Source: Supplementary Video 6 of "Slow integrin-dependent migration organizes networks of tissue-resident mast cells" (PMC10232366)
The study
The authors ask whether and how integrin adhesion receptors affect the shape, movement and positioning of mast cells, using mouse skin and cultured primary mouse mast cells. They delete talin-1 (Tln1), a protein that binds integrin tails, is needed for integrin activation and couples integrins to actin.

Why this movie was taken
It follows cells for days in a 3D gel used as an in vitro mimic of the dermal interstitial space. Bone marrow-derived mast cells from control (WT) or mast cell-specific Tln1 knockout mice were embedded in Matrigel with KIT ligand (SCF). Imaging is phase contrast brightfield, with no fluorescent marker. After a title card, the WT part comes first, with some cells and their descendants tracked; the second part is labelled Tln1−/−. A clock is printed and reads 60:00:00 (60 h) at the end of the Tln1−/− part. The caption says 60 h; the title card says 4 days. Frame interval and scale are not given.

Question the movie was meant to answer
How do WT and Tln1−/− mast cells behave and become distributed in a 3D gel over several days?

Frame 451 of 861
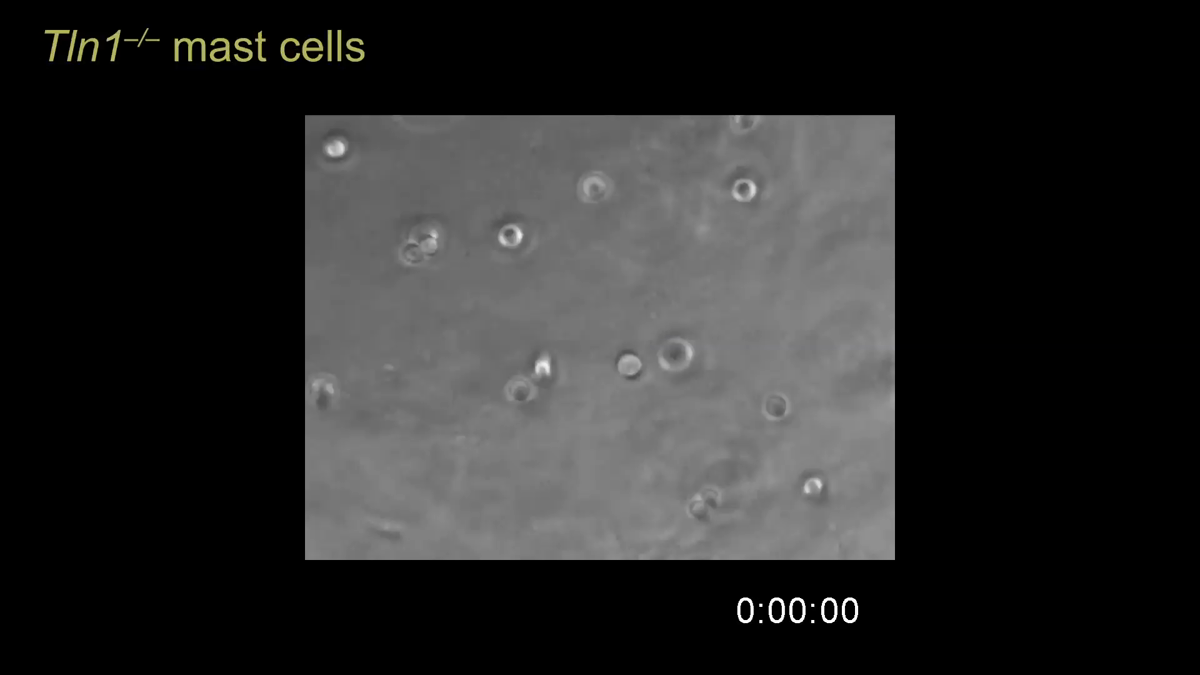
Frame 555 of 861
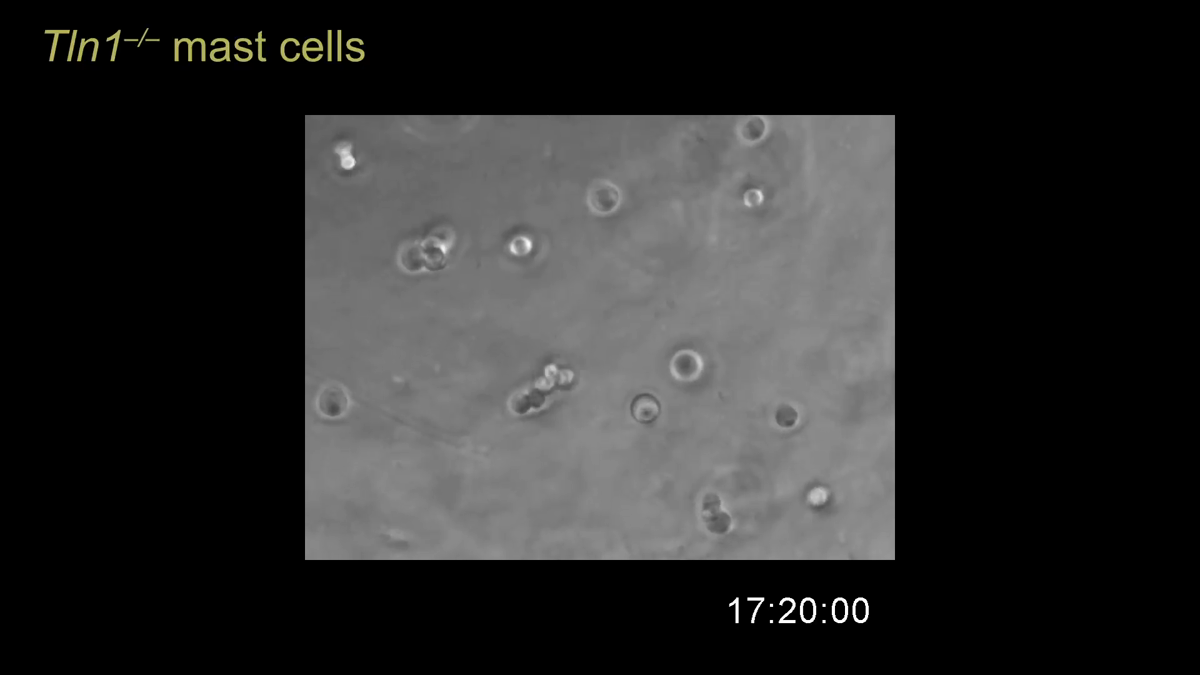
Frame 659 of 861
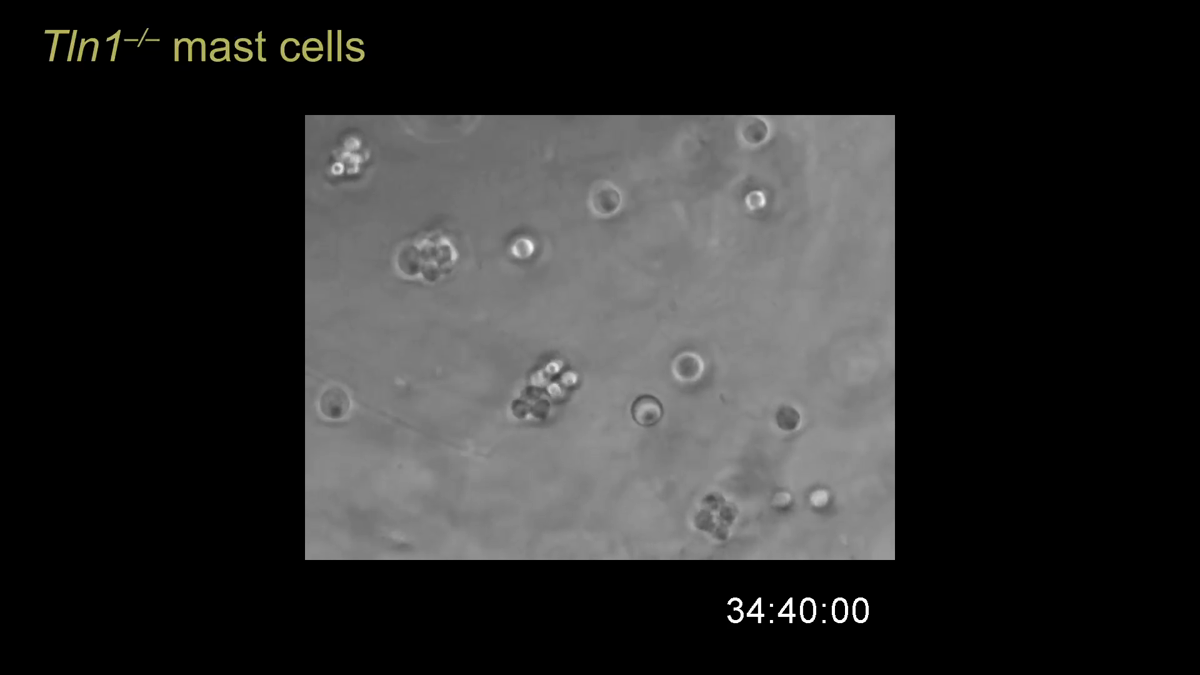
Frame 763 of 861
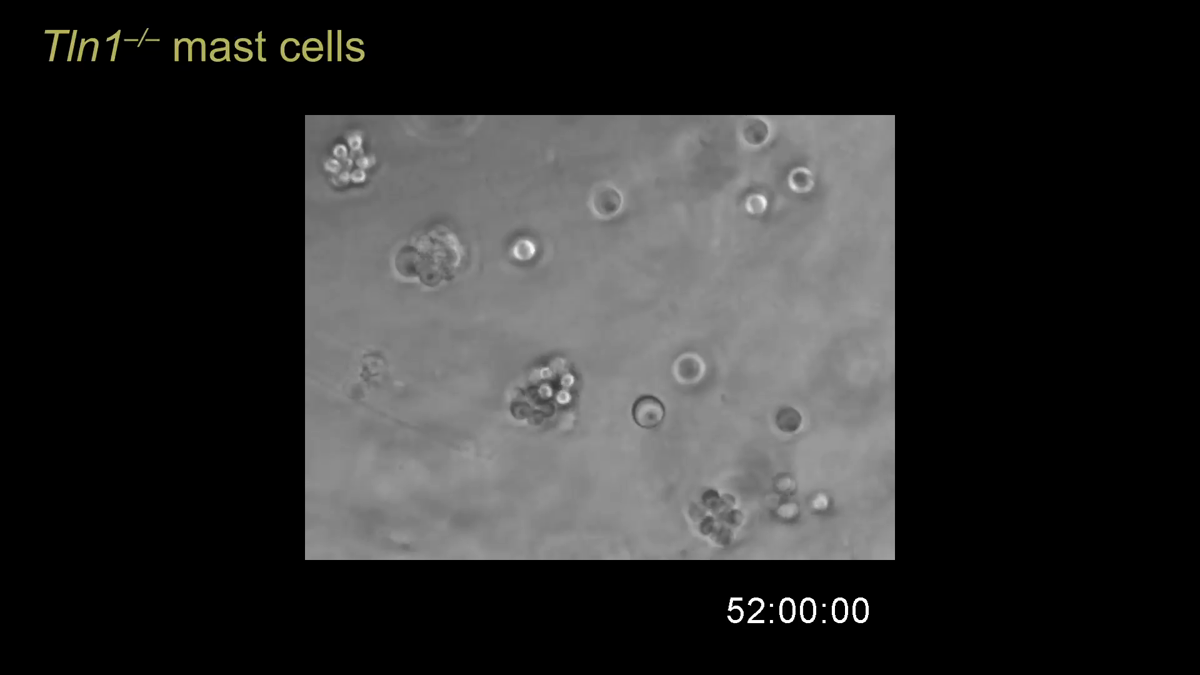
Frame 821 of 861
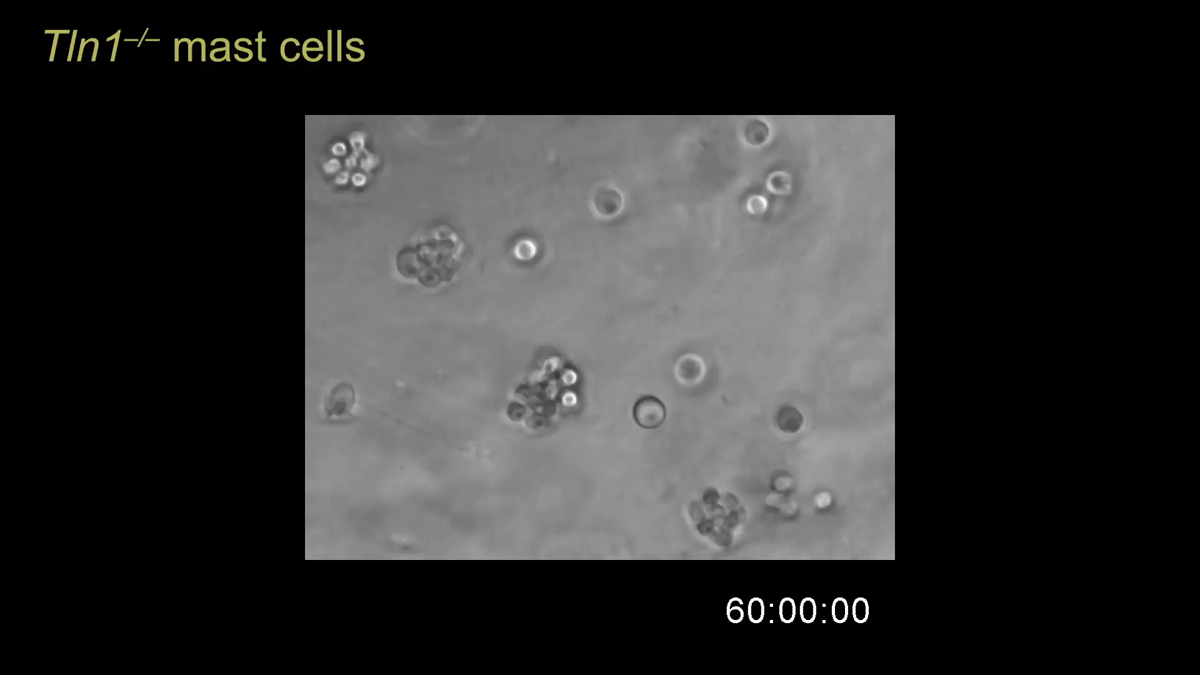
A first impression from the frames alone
A knockout cell quiet for about 51 h becomes ragged, leaves, and appears to return to its old site. Seen: a static round cell becomes ragged from about 51:20, leaves its place, reaches the edge by about 53:20, and at 54:40 a round cell with the same dark cap occupies the original spot; it is ragged again at the end. Inference: the first cell may have left a cavity or softened path that guides return when integrin grip is absent. Incomplete Tln1 deletion would instead explain the motility, but not by itself the return. Continuity of identity is likely, not proven.

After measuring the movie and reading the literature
A stuck mutant cell leaves and comes back
One mast cell lacking talin, a protein needed for gripping its surroundings, sat still in a gel for about two days, crawled roughly 50 micrometres away in a ragged shape, and was back in the same spot within about four hours; why it came back is not known.

What caused the return is untested: the matrix is unlabelled, and a search for a trail found none that could be trusted. What can be claimed is one event in one cell.

Mast cells lacking talin-1 are expected to stay put and divide into clumps. This one, at the left edge, rested as a smooth round cell for about 51 h. It became ragged, left, and by 52:20 its site was empty. It reached the image edge, turned, stretched into a dumbbell at 54:20, and at 54:40 was back and rounding up. Similarity of the site to its earlier appearance fell from about 0.9 to about 0.1 and returned to 0.94, then slipped to 0.6-0.7 before a second ragged episode. It settled 4-6 px from where it began; drift was 0.3 px or less. Identity is likely, not proven, because the edge cuts the cell for over an hour.

The way home was bent. At 54:20 the leading lobe lay 26 px off the straight route and 97% of it was on outbound ground, against about 50-60% when rotated 30 degrees. This is one frame and a broad control.

Is return common? In two movies, 2 of 3 long knockout excursions came back to near the start; the other cell in Video 7 did not. A further knockout cell returned partly. My test of whether the Video 7 cell reused its lane was uninformative. Wild-type dot tracks gave 0 returns in 32 excursions by the rule that the focal cell passes, but that cell was picked for returning and the wild-type tracks are short.

The most likely cause is that a weakly gripping cell re-entered space it had opened, about 45%. A hidden seam (25%) and chance (20%) remain live. Residual talin could explain moving, not returning.

The paper reports rare amoeboid escape. Its Extended Data Fig. 6g draws what look like out-and-back tracks for other knockout cells, without comment, so the behaviour is partly on its pages. Its Fig. 3h shows the focal cell in nearly the same place at both end points, hiding the trip. Path memory is known in epithelial cells on patterns (PMC8257581) and lasting channels in plastic gels (PMC6175826). What remains new is this single case. The decisive test is labelled matrix and frequent z-stacks, with all escapes scored for return in both genotypes and talin stained afterwards.

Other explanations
1. Pre-existing seam, interface or surface restricting movement: ~25%. For: a straight line crosses the site, visible from about frame 473 and unchanged when the cell leaves. Against: the path leaves that line. An unseen plane is not excluded.
2. Chance reversal without guidance: ~20%. For: N = 1; one other escapee did not return. Against: return to 4-6 px by a bent route; 0 of 32 WT excursions returned by the same rule, with the limits above.
3. Identity swap at the edge: ~5%. For: cell cut by the edge 53:00-54:20, 20-min gaps. Against: always partly in view, one end of a single dumbbell at 54:20, nothing left at the edge at 54:40. The dark cap is weak evidence, since it may depend on depth and illumination.
4. Dying cell, focus or drift: ~5%. It rounded up again for about 4 h; drift 0.3 px or less.
Compatible with any of 1-3: incomplete Tln1 deletion. A faint talin band remains in the blot; it could explain motility but not return. Not tested in this cell.

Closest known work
PMC10232366 (source, opened): same cells and gel; reports rare amoeboid escape and plots apparent out-and-back tracks in Extended Data Fig. 6g without comment.
PMC8257581 (opened, passages): nearest known idea. MDCK cells on fibronectin patterns leave footprints that favour visited ground and give back-and-forth movement. Differs: 2D, adhesive epithelial cells, deposited footprint.
PMC6175826 (opened, passages): cancer cells open lasting channels in plastic hydrogels containing basement membrane matrix. Differs: other cells and gel, not about return.
PMC10431708 and PMC10980809 (search abstracts only, not opened): cell-made tracks and gel interfaces guiding migration.
Left as new: one integrin-grip-deficient mast cell resting ~2 days, leaving, and re-occupying its own site; and the remark, absent from the passages read, that such cells can come back.

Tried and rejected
- Visible tunnel: not found against a control interval. Weak negative, as no known tunnel served as positive control in a compressed 10x movie.
- Video 7 same-lane test: failed as evidence; shifted controls overlap as much, because the mask includes neighbours. A second segmentation gave no output.
- WT baseline: 0 of 32 (40 px) and 0 of 16 (60 px) returns; rule scored the knockout track, but selection, fragmented tracks and unequal starting state limit it.
- Movement along the visible straight line: rejected.
- Drift or focus as sole cause: rejected.
- Tracking of the upper-right pair failed at frame 799; other frames checked by eye in a check.
- Searches for immune cells returning to vacated gel cavities: nothing direct.

